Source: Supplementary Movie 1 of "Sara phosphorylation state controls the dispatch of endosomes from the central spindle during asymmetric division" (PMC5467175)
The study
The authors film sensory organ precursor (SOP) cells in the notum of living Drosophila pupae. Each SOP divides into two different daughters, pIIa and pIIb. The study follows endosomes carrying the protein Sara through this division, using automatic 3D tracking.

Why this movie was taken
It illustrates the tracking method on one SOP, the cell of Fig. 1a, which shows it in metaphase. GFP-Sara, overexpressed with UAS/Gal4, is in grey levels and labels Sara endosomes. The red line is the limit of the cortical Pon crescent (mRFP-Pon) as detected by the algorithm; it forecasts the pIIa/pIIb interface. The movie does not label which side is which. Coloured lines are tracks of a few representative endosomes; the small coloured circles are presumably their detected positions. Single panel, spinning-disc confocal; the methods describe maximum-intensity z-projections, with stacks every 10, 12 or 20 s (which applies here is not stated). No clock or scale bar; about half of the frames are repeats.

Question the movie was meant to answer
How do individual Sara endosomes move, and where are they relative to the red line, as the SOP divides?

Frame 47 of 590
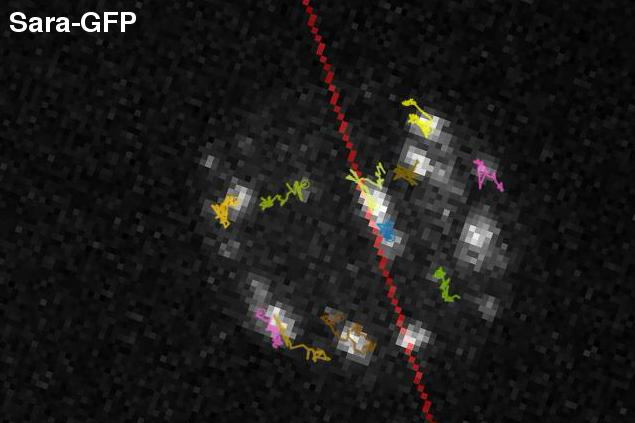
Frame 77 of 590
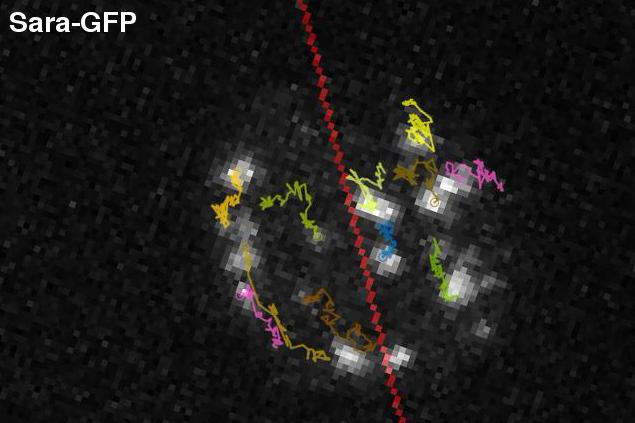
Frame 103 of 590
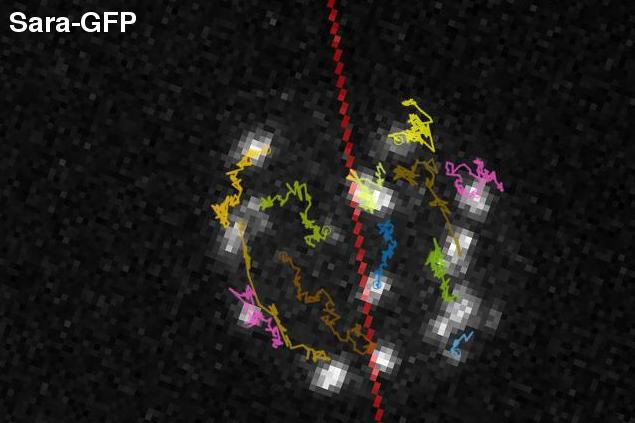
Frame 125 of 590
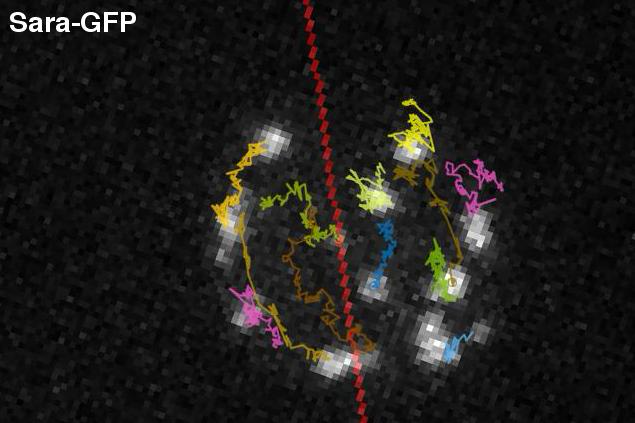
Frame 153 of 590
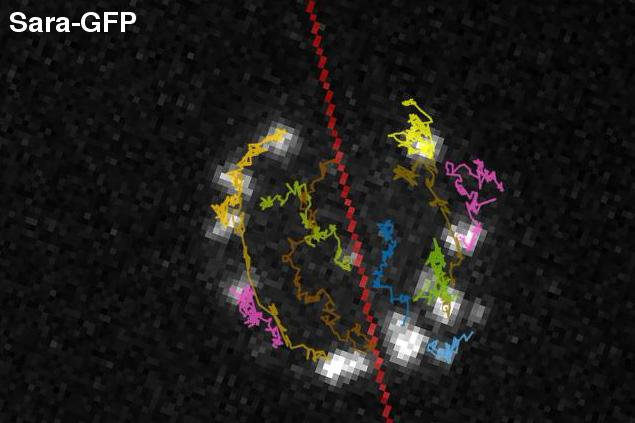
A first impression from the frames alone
Endosomes circle beneath the cortex in one rotational sense without matching rotation of the Pon limit. Seen: tracked endosomes on the sparser flank climb and pass over one end of the cell, those on the richer flank descend, and bright bodies at the other end cross toward the sparser side. All circulate in the same sense, by tens of degrees, while the detected Pon limit only wobbles. Inference: this is not rigid cell rotation. It could be chiral cortical or cytoplasmic flow, spindle or aster rotation beneath a fixed Pon crescent, or motor transport along curved astral microtubules. It would mix endosomes between the prospective halves before sorting starts, and so erase any earlier inequality.

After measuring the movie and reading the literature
Endosomes circle one way before the cell divides
In the one fly sensory precursor cell filmed, most endosomes near the cell edge that moved drifted clockwise by tens of degrees well before the cell elongated and then stopped, while the polarity boundary turned only slightly the same way; the unseen spindle turning into position is the likeliest cause, but it was not labelled.

What cannot be tested comes first. This is one cell in one movie, projected, with no spindle marker and no visible neighbours. Cause, handedness and generality are open.

As this sensory organ precursor approaches division, its Sara endosomes lie mostly around the periphery, more on one flank than on the other. Fig. 1a shows that the sparser, left flank carries the Pon crescent and will become pIIb. I masked the overlay and re-tracked the bright bodies.

The circling is there. In frames 47-153, 11 of 16 peripheral track pieces turned clockwise by more than 5 degrees, none counter-clockwise; in 153-253, 9 of 15 did and one went the other way. The mean rate was -3.2 degrees per 10 frames, interval -4.6 to -1.7, then -1.7; before frame 47 and after 253 it did not differ from zero, though before frame 47 clockwise movers already led 8 to 3. Controls recover imposed rotations and ignore translation; the pixel grid does not turn.

The description needs two corrections. Flank bodies travel roughly 50-75 degrees, bodies near the ends of the Pon line only about 11. And the Pon limit also turns 6-8 degrees in the same sense. Rigid rotation is therefore a poor account, as the reader inferred.

Could endosomes simply be gathering at the equator? Seven pieces distinguish the two ideas, and all seven went clockwise, away from their nearer end. Rotation predicted left-out tracks better (error 11.4) than convergence or no motion (both 16.0).

The likeliest cause is ordinary. SOP spindles move until metaphase and then settle (PMC12084343), and early endosomes can associate with spindle poles. Turning of spindle and asters under a nearly fixed crescent would be transient and precede elongation, first clear near frame 451. Against this, the innermost tracks show no net turn. Chiral flow and shared-track transport remain possible.

Does circling erase an earlier inequality? The Pon-side share of bright signal rises from 0.37 to 0.48-0.58 by frame 253, but falls from 0.46 to 0.40 during the fastest turning. That counts against rotation as the cause.

The paper draws these arcs in Fig. 1a without remark; its distance-to-plane measure does not resolve them. Figs 2, 3, 5, 6 and Supplementary Figs 1 and 5 add no tracks. What is left as new is modest: endosome circling, in one cell, at a stage when spindles are known to turn. Labelled centrosomes in several SOPs would settle it.

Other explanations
1. Chiral cortical or cytoplasmic flow (about 15%). For: one sense round most of the periphery, absent in the innermost tracks. Against: end bodies and the cortical Pon limit barely turn, and it stops. Handedness untestable with 1 cell. A revolving mitotic actin wave is a sub-case, untested.
2. Independent motor transport on curved astral tracks, sharing a sense by chance or by shared tracks (about 15%). For: uneven speeds. Against: 11 to 0.
3. Convergence on the two ends of the Pon line, mimicking rotation (about 8%, lowered from about 20% after). For: bodies collect there; 6 of 11 and 7 of 10 moved toward the nearer end. Against: all 7 discriminating pieces went the other way (5 and 2), and convergence predicts left-out tracks no better than no motion over 47-252.
4. Whole-cell or tissue rotation (about 8%). Could explain the 6-8 deg shared with the Pon limit, not 50-75 deg on the flanks. Neighbours not visible; out-of-plane rotation not testable in a projection.
5. Tracking or display artefact (about 4%). Against: constant grid, synthetic controls, independent re-tracking. Remaining risk: merged bodies and fragments.

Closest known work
Nearest opened: PMC12084343, SOP spindle orientation; same cell and stage, states that the spindle stays dynamic until metaphase and then settles, citing Bellaiche 2001. Different: no endosomes. Left as new: one-sense endosome circling with a nearly fixed Pon limit, in 1 cell.
PMC2637423 (opened): SOP centrosomes with RFP-Pon live; cites Bellaiche 2001, whose title names mitotic spindle rotation. No endosomes. Bellaiche 2001 itself not opened.
PMC9114397 (opened): SOP spindle angles with Pon; no endosome motion in the passages read.
PMC4958339 (opened): wing disc spindle angles vary over time before anaphase, relative to the tissue plane; analogy only.
PMC6163544 (opened): RAB5 endosomes at spindle poles and spindle in human cells; no rotation in passages read.
PMC7759381 (not opened, abstract): microtubules, organelles and F-actin move together in frog egg extract.
PMC7394549, PMC4269833 (not opened, abstracts): chiral counter-rotating cortical flows in C. elegans.
Ten searches found no report of one-sense endosome circling in a mitotic SOP; closed papers were not searched.

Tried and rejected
Convergence on the equator as sole cause: rejected by direction counts and left-out-track prediction. Per-frame display rotation: rejected. Cell translation: rejected by fixed versus moving centre and synthetic shifts. Repeated frames: none found. Spindle orientation from dark zones in the haze: failed, masked by bright endosomes. Short-window harmonic fits: too wide to use. Sector cross-correlation at the bottom and for frames 5-45: unstable. Other figures as extra cells: no time series with tracks. First script failed on an import.

